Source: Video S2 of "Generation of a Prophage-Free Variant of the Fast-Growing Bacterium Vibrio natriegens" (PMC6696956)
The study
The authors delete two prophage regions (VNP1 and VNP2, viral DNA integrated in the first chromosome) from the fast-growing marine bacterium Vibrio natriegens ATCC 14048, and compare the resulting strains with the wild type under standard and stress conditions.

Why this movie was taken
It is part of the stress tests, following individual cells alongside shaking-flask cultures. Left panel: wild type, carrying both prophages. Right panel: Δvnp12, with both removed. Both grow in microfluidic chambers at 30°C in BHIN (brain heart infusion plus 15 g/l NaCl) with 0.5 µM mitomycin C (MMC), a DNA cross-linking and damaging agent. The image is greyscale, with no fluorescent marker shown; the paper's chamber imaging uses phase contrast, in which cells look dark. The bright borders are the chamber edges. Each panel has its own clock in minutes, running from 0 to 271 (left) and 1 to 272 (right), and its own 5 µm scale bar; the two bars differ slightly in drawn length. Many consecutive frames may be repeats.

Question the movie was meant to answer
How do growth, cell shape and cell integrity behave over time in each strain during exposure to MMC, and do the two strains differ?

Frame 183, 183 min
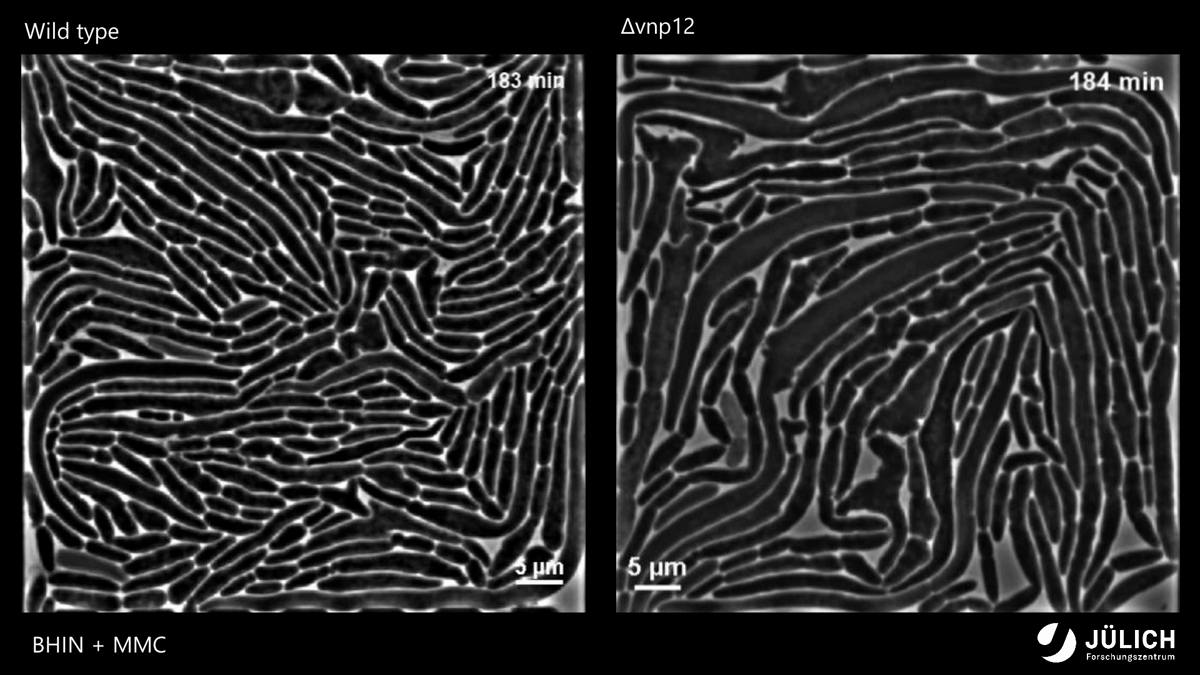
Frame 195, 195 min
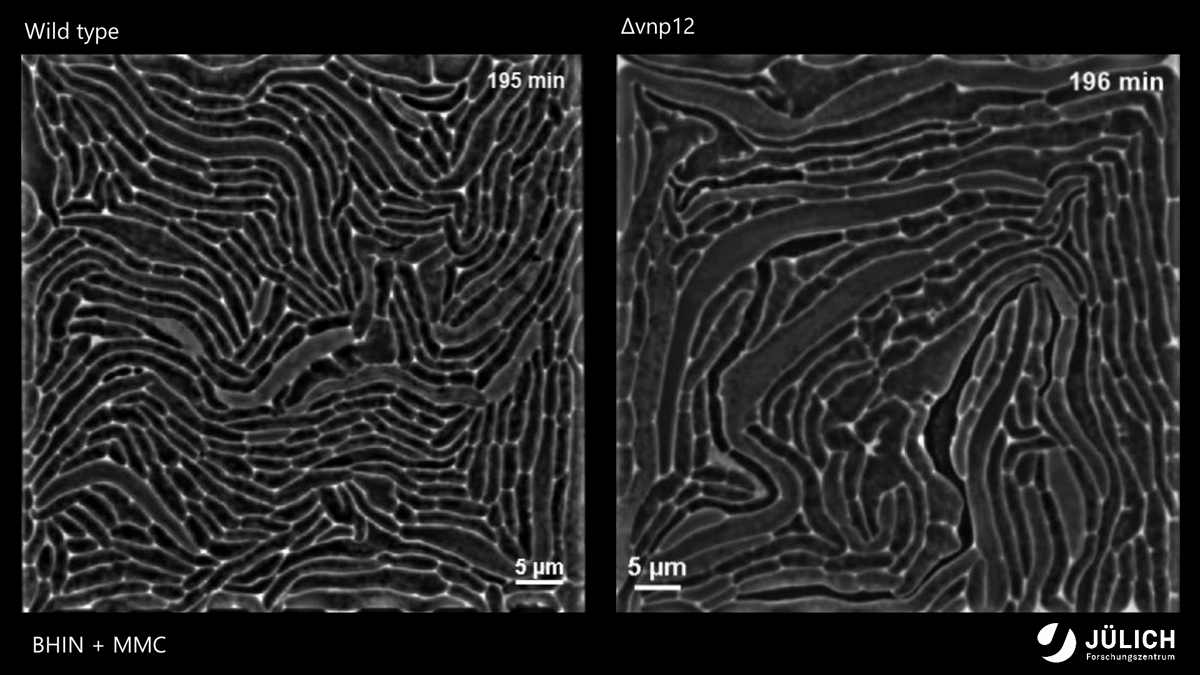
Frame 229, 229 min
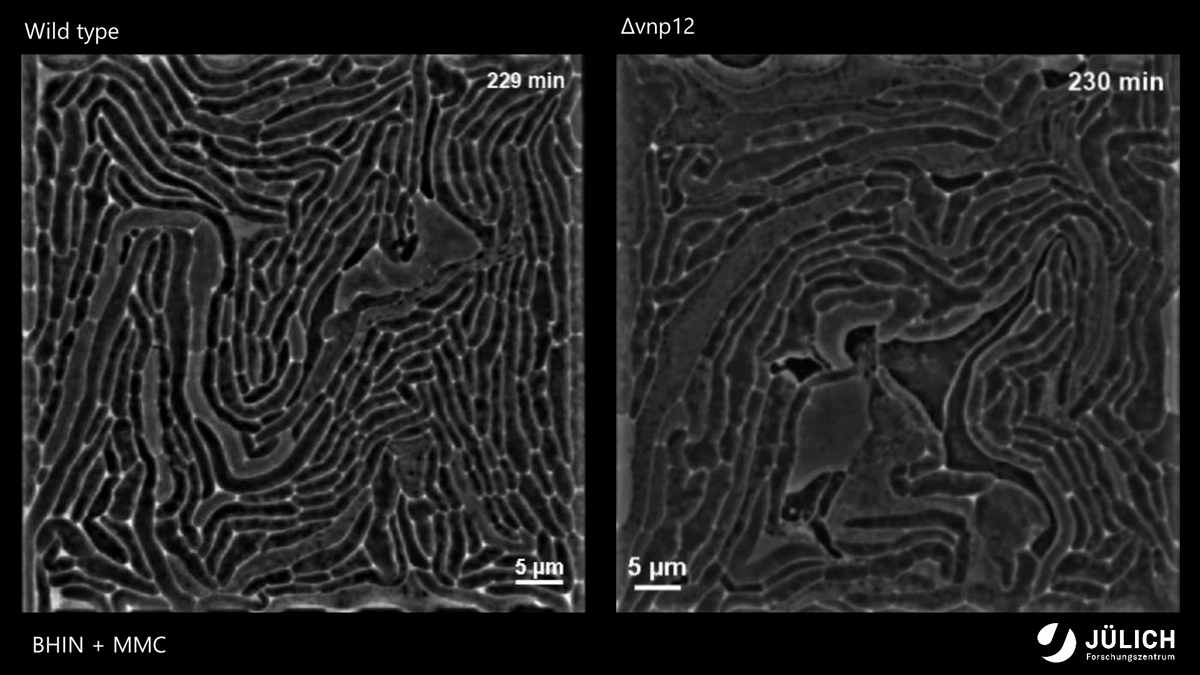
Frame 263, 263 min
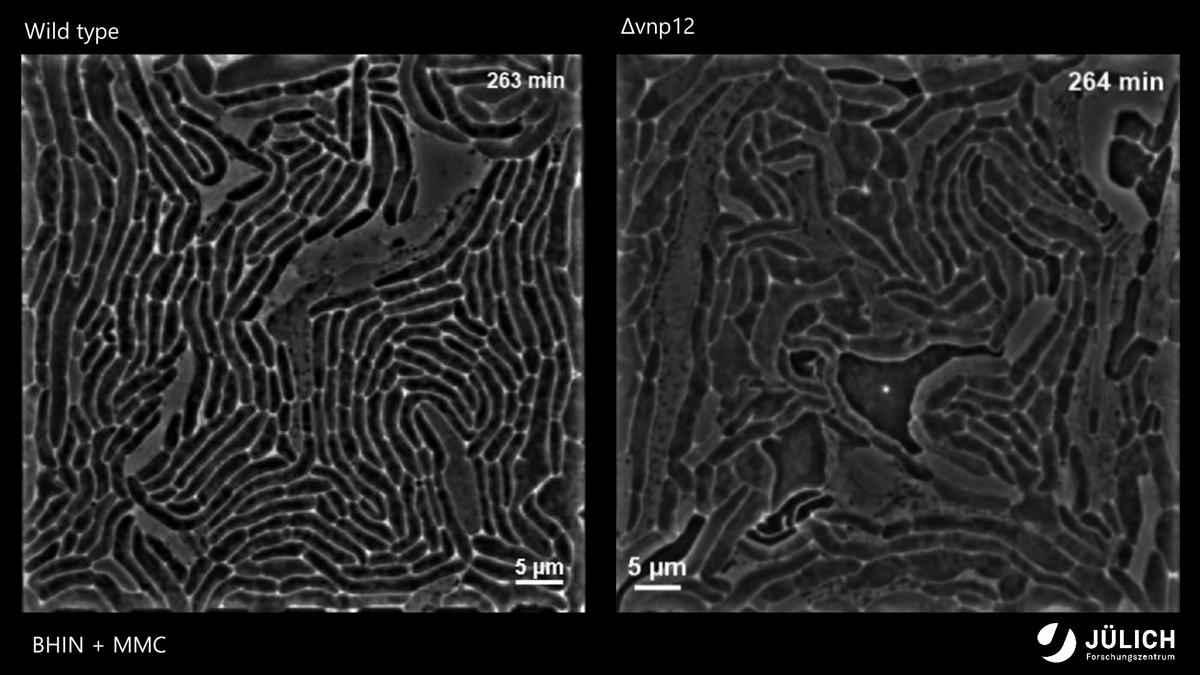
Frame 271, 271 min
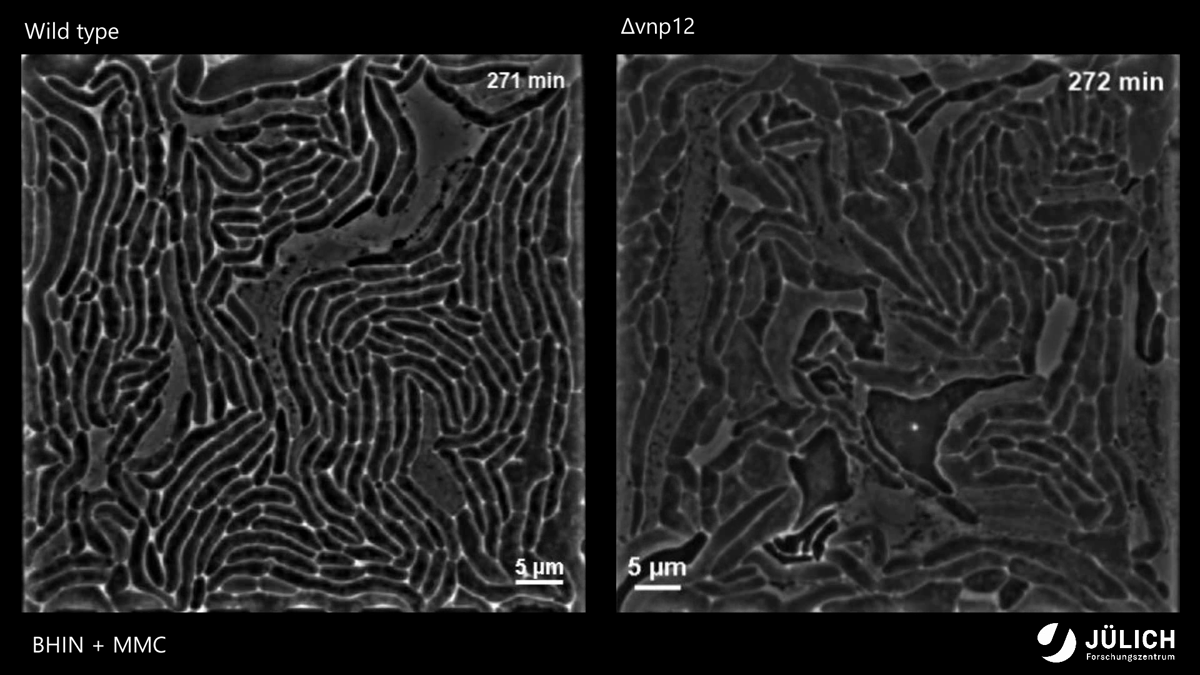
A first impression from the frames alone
Central dark triangle and pale area change state repeatedly, possibly together. Frames show the region with a very dark concave body at 209-217, largely grey at 224, dark again with a large pale area at 229-232, grey at 240, then dark beside a pale area at 247. Repeated reversal is not expected of simple death. It could be pulses of colony pressure, osmotic shrink-swell cycles in giant cells, or fluid moving between a pocket and cells as cells leave the chamber. Coupling between the two areas is inference from sparse frames.

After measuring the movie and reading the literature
Crowded damaged bacteria can darken, then fade
In packed chambers of DNA-damaged Vibrio natriegens a few large cells were seen to turn very dark and fade again within minutes; the "dark triangle" of the report is two neighbouring cells, and why they darken was not tested.

The central part of the claim, one triangle pulsing together with a pale area, is not what the movie shows, and the cause of the darkening could not be tested here: no density-calibrated image, tracer, displacement field or neighbour-lysis timing was available or run.

The movie shows Vibrio natriegens in mitomycin C until filaments and giant cells fill the chamber. Every real image (one per 2 min) shows that the dark body at 209-219 is a narrow curved cell, while the dark triangle after 241 is a giant neighbour already visible and grey earlier. The reported reversal mixes the two.

Some reversal remains. I followed four hand-picked objects; all four return from dark to grey at least once, but only two do so with several usable dark frames. The curved cell's darkest level is 11-17 at 207-219, reaches 24 at 223, close to ordinary cells, falls to 10.6 at 231 and is 30-34 at 233-239, where fewer profiles were usable and leakage is possible. The left region darkens at 233-235 and pales by 239. The triangle dips in one image (229) and later stays dark. The round body's flicker rests on leaking outlines. Cells that never darkened were not counted.

Darkness went with smallness in two objects (Spearman 0.62; 0.82 on selected frames). Several frames break this, and phase contrast itself makes wider objects paler. The left region may be a ghost or pocket, not a cell.

Ordinary-cell darkness over the panel varies by one grey level, so panel-wide focus is not the cause. Triangle and pale area show no zero-lag link (r=0.09). A few lagged correlations among 40 uncorrected tests reach p of about 0.01, including curved cell against left region (-0.76), but that one disappears on differencing.

It is not confined to the prophage-free strain: one wild-type cell turns black at 205-219 and is ordinary at 221, and in one of three other movies, S4, dark rods become grey and wider by the next real image, judged by eye. The drug-free movie shows none in about 30 min of crowding.

Local shrinkage and re-swelling is my leading reading at about even odds; optical contrast from changing neighbours and shapes is a serious rival. The nearest paper opened is reversible osmotic shrinkage in E. coli. What is left as new is only its apparent occurrence in a few large cells without an imposed shock. The source paper mentions elongation and lysis only.

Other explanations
1. Optical contrast or shade-off (about 35%): the cell changes little, while neighbours become paler or the shape widens. For: T's lasting dark state coincides with pale, bright-edged neighbours; giant-cell centres stay near 40 throughout; wide objects pale in phase contrast. Against: S darkens and fades in 2-8 min with ordinary cells flat.
2. Different objects in one place (shown for the first reader's sequence, which mixes S and T). It does not explain S at 219-223-231 or L at 231-239 if my by-eye identities are right.
3. Irreversible leakage or lysis: possible for S after 231; does not fit S's 223 to 231 re-darkening.
4. Local focus or chamber-height change: not excluded for R at 237-243; panel-wide drift as whole cause under 5%.
5. Colony pressure pulses or fluid exchange between T and L (about 7%): no T-L link at lag 0; some uncorrected lagged level correlations exist; PIV not run.
6. Splice or display scaling (under 3%).

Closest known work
Nearest: PMC3325977 (opened, passages): single E. coli shrink within seconds of hyperosmotic shock and recover in about 15-20 min. Same: reversible shrinkage. Differs: imposed shock, isolated cells. Left as new: only that a few large Vibrio cells in an MMC-treated packed chamber darken and fade with no imposed shock.
PMC11809470 (opened, passages): yeast density rises with growth-induced pressure; gradual, no single-cell reversals.
PMC3869158 (opened, passages): shocked E. coli leak yet stay phase dark, or burst; no cycles.
PMC4834629 (abstract only): explosive lysis; related lysis only.
PMC6696956 (source): not reported.

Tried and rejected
Watershed outlines leaked or failed in several frames (T at 237, 243-249; R at 231-237; L at 223-229, 239, 249); L's correlation uses 15 selected frames. T's area drop 10,360 to 6,642 px (227 to 229), back to 10,471 at 233, is not claimed, because a left lobe is included at 227 and not at 229. R's ray area jumps to 10,324 and 10,153 px at 237 and 241, a leak, so its flicker is not counted as firm. Object-centre grey was insensitive. Panel-wide drift rejected. Coupling: 4 pairs, 5 lags, levels and differences, no consistent link. Seven literature searches found no report of this event; they match only titles and abstracts.

